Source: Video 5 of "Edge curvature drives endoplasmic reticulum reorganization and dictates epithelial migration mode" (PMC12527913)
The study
The authors make gaps with convex and concave edges in cultured epithelial sheets, and cut wounds in mouse embryonic skin, where edge curvature arises by itself. They ask how the inside of the cells is organised at differently curved edges and how this relates to the way the cells move.

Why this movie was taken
It is the live view of the skin explant model. Dorsal skin from a mouse embryo (E14.5-E16.5, C57 strain, no inhibitor mentioned) was incubated overnight with SiR-actin and verapamil, cut with a scalpel, and held with Matrigel, epidermis facing the glass, on an inverted confocal. There is one panel and one channel: SiR-actin, which labels actin, shown in blue, with the strongest signal near white. There are 4 frames; the printed clock runs from 0 to 30 min. No scale bar is visible and no structures are labelled.

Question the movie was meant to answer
What do the wound edge and the actin along it do in the first half hour of imaging, and does this depend on the local shape of the edge?

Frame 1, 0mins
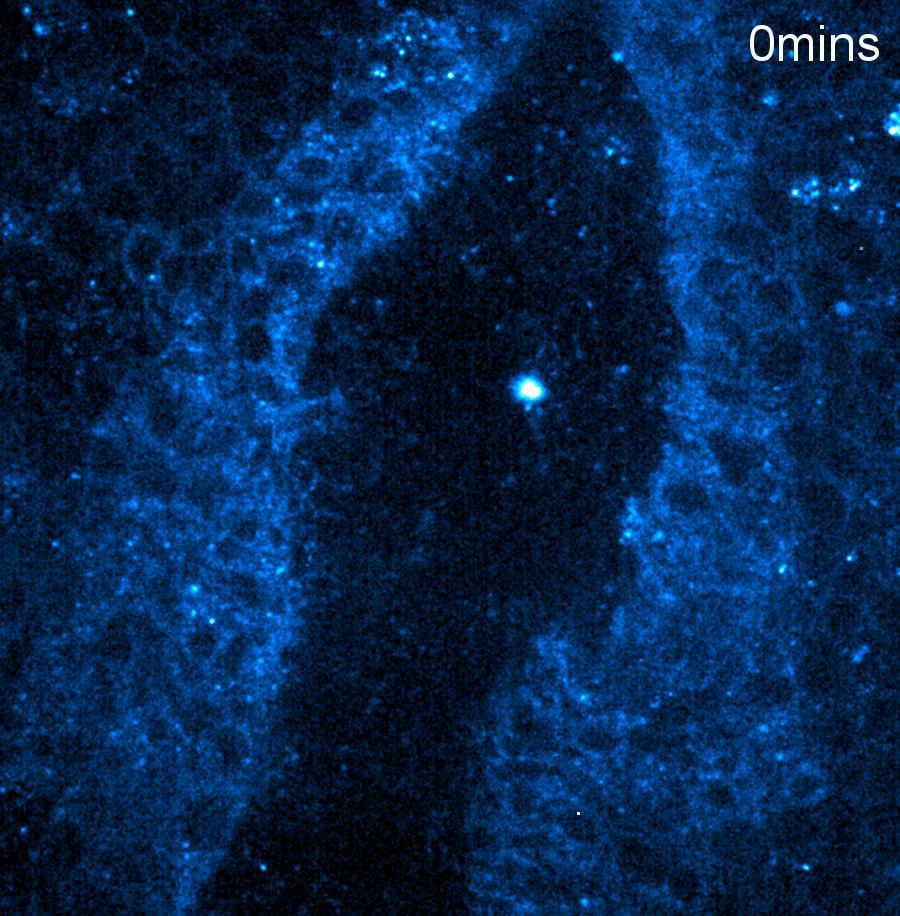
The embryonic epidermis has been cut through, and its keratinocytes now border an open wound. These cells are joined by cadherin junctions tied to cortical actin, and SiR-actin, a ligand for filamentous actin retained with the help of the efflux blocker verapamil, outlines many of them as dim rings. In other epithelia, gaps close in two ways: edge cells crawl forward on Arp2/3-driven lamellipodia, or a contractile actomyosin cable running from cell to cell pulls the margin together. Edge curvature can bias that choice, because tension along a cable draws a concave margin into the gap but pushes a convex one back. The movie asks whether the living skin edge behaves this way.

At clock zero the wound is wide open, and the scalpel has left varied curvature: the gap bows into the tissue along the upper part of one margin, while lower on that side a lobe of epidermis juts into it. Actin signal is raised in a band several cells deep on both sides, smoothest along the upper bowed margin and more patchy and cellular at the lobe. No thin, continuous cable is resolved. The band may reflect early actin assembly, but cut tissue tilting or curling through the focal plane could also produce it. A small actin-containing projection reaches into the gap from the opposite margin; one frame cannot show whether it is a protrusion or torn tissue.

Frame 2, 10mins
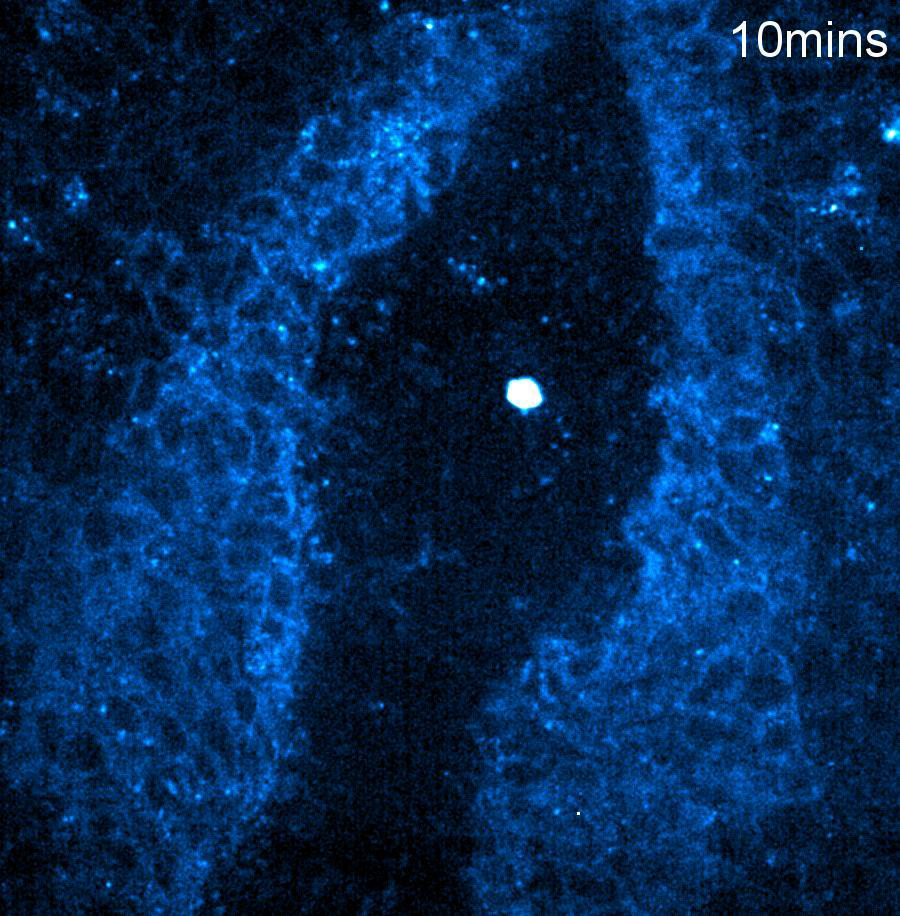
The wound has begun to narrow, unevenly. The nearly straight margin facing the lobe has moved inward by about a third of a cell width, the upper bowed margin by about a fifth, and the lobe tip hardly at all, so the narrow part of the gap is roughly a tenth narrower. Cells well behind the straight margin have shifted the same way, and those in the lobe have shifted toward them, so part of this is whole sheets converging rather than edge cells advancing. Cut skin relaxing or dermis contracting could do that.

The first cell row of the straight margin has also gained some actin signal, with short strands running parallel to the cut. They could be the start of a supracellular cable, in which myosin II would pull on filaments linked through junctions, but they stand out no more than ordinary cell outlines, and SiR-actin shows neither myosin nor tension. Higher on this margin, beside an inward notch, a thin actin line now borders the gap. Cell outlines have sharpened away from the wound too, so a change of focal plane probably adds to these gains and to the apparent edge shift. The bowed margin now resolves into separate cells, so its earlier smoothness was not evidence of a cable. The earlier projection no longer stands out, having retracted or left focus, and no broad lamellipodium is clear.

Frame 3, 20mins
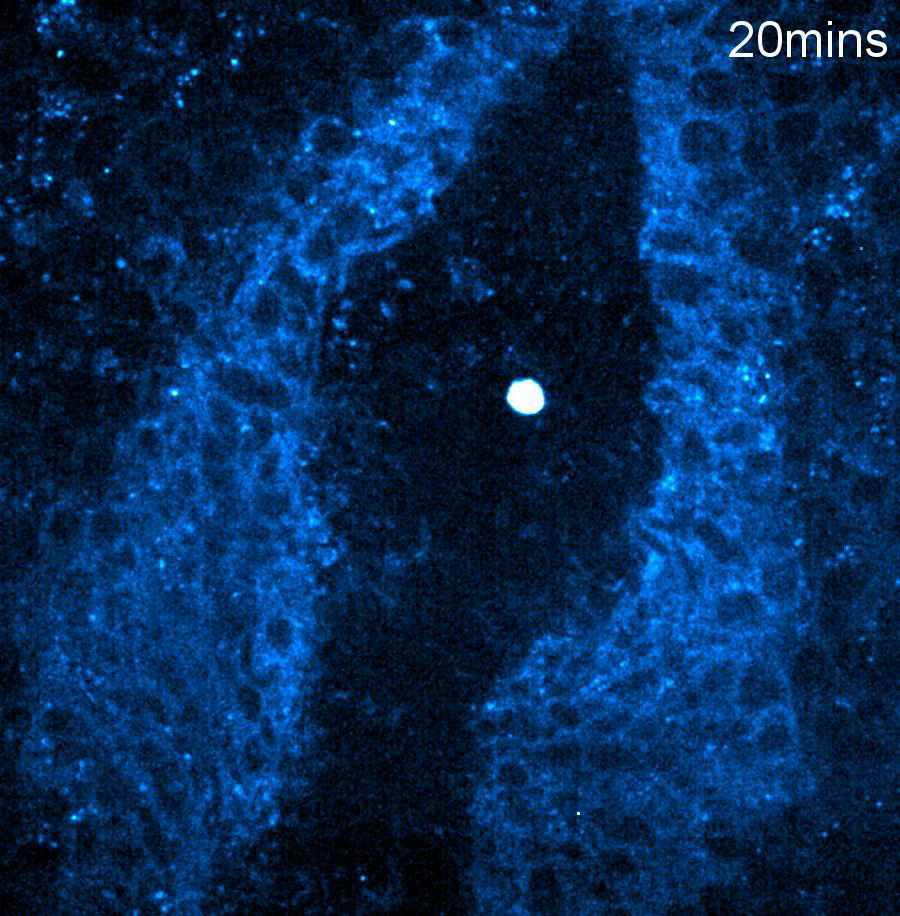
The epidermal sheets on either side of the narrow part of the gap keep converging, while the edge keratinocytes fail to build a lasting cable along the straight margin. Cells several rows behind that margin and cells throughout the lobe have each moved toward the gap by roughly a tenth of a cell width or slightly more, so the tissue is being carried in as blocks. The straight margin and the bowed margin have each gained about a fifth of a cell width, and the lobe tip less than a tenth. Unlike the straight margin, the bowed one has moved clearly further than the cells behind it, so its edge cells may be spreading or being drawn in locally; a sloping edge crossing a shifted focal plane could look the same.

On the straight margin, most of the lower parallel actin has given way to broader signal and rings around individual cells, which weakens the idea of an emerging cable; the line beside the notch persists. Small rounded projections remain, one now ring-like, which could be a bleb, where cortex encloses bulging cytoplasm, or a damaged cell fragment. Across the gap, where the bowed margin turns into the lobe, cells show short actin streaks, possibly stretched cortices or local bundles, and faint wisps beyond them could be thin protrusions. No broad lamellipodium is resolved.

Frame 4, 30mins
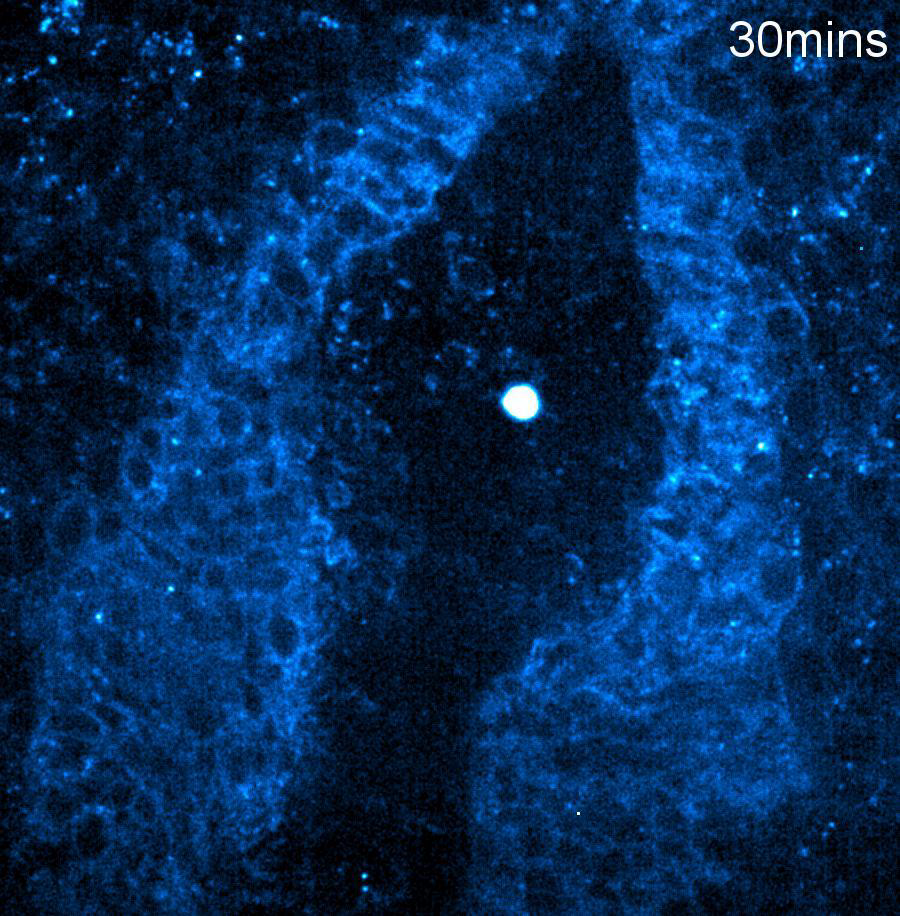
Cells along the bowed margin now show the clearest actin gain: over the band several cells deep behind the edge, SiR-actin signal has risen by more than a tenth since 20 minutes, while the straight margin and the lobe have not brightened. Some outlines there run toward the gap. This could be actin assembling across several rows of a concave margin, or that part of the sheet tilting further into focus; one optical section cannot separate them. On the opposite margin, the line beside the notch persists and stands out somewhat better, bordering several neighbouring cells, with elongated outlines behind it. It could be junction-linked cortex under tension, as in a short cable, but it runs from an inward notch to a projecting corner, so it does not assign cable-like actin to one curvature.

Lower on this margin, rounded and folded projections persist. Blebs usually retract within minutes, so damaged cells or fragments now seem more likely. The streaks where bow meets lobe have partly given way to networked signal, with no clear lamellipodium.

The wound remains open, but over half an hour the narrow part of the gap has lost about a fifth of its width. The straight margin has moved in by roughly two-thirds of a cell width or a little more, the bowed margin by nearly half, and the lobe tip by a quarter at most. Bow outpacing lobe fits cable tension, but the straight margin leading them both, and sheets moving in behind it and the lobe, mean curvature alone does not explain the advance.

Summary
The cut embryonic epidermis is a sheet of junction-linked keratinocytes whose cortical actin can be rebuilt at a free edge, in other epithelia as crawling lamellipodia or as a contractile cable. Here the wound stayed open but its narrow part lost about a fifth of its width in 30 min. The straight margin facing the lobe moved in by roughly two-thirds of a cell width or a little more, the bowed margin by nearly half, and the lobe tip by a quarter at most. Cells behind the straight margin and throughout the lobe moved toward the gap as blocks, whereas those behind the bowed margin moved much less than its edge. Actin changed in patches. Strands on the straight margin at 10 min had mostly given way to cell outlines by 20 min. Higher up, a thin line beside a notch, visible from 10 min, persisted and stood out best at 30 min. The band behind the bowed margin brightened, mostly after 10 min. Focal changes probably account for some of these differences.

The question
The movie answers this partly. The edge advances unevenly, and its actin changes within minutes and differs between neighbouring stretches. In cultured epithelium and fly wounds, concave edges favour actomyosin cables and advance faster, while convex ones favour lamellipodia (PMC4510701). The bowed (concave) margin outpacing the lobe tip, and gaining actin, fits that rule. Three things stop it being a demonstration: the nearly straight margin moved most, much of the motion on that side and in the lobe is whole-sheet convergence, and the best cable-like line spans a notch and a corner. No continuous cable along the bow and no broad lamellipodium is resolved, though fine ones could be missed here. Age matters too: in mouse fetuses, wounds made at E14 had actin cables for up to 36 h, but those made at E15 lacked them in early healing (PMC9508246), and this explant could be either side of that change. One wound, four time points, one optical section and no myosin or tension readout cannot settle it.

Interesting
1. The two sides of the narrow gap approach each other from several cell rows back, so the tissue seems to be carried rather than led by its edge. Dermal contraction or relaxation of the cut explant are my leading guesses, with moderate confidence that the motion is not stage drift, because the sides move in opposite directions. Tracking dermal cells, or adding blebbistatin, would test it.

2. The bowed edge moved well ahead of the cells behind it while the band there brightened. Local spreading or cable tension could do this, but so could a sloping edge shifting in focus. Confidence is low. Z-stacks with myosin II, and laser cuts along the bow and the lobe to compare recoil, would separate these.

3. The actin line beside the notch persists while the strands below it are mostly lost, and cells behind it look elongated toward the gap at 30 min. Tension might stabilise it locally. Lower down, rounded, folded projections persist, probably damaged or extruding cells, which might hinder edge assembly. Both are guesses; myosin II imaging with a viability dye, every few seconds, would test them.

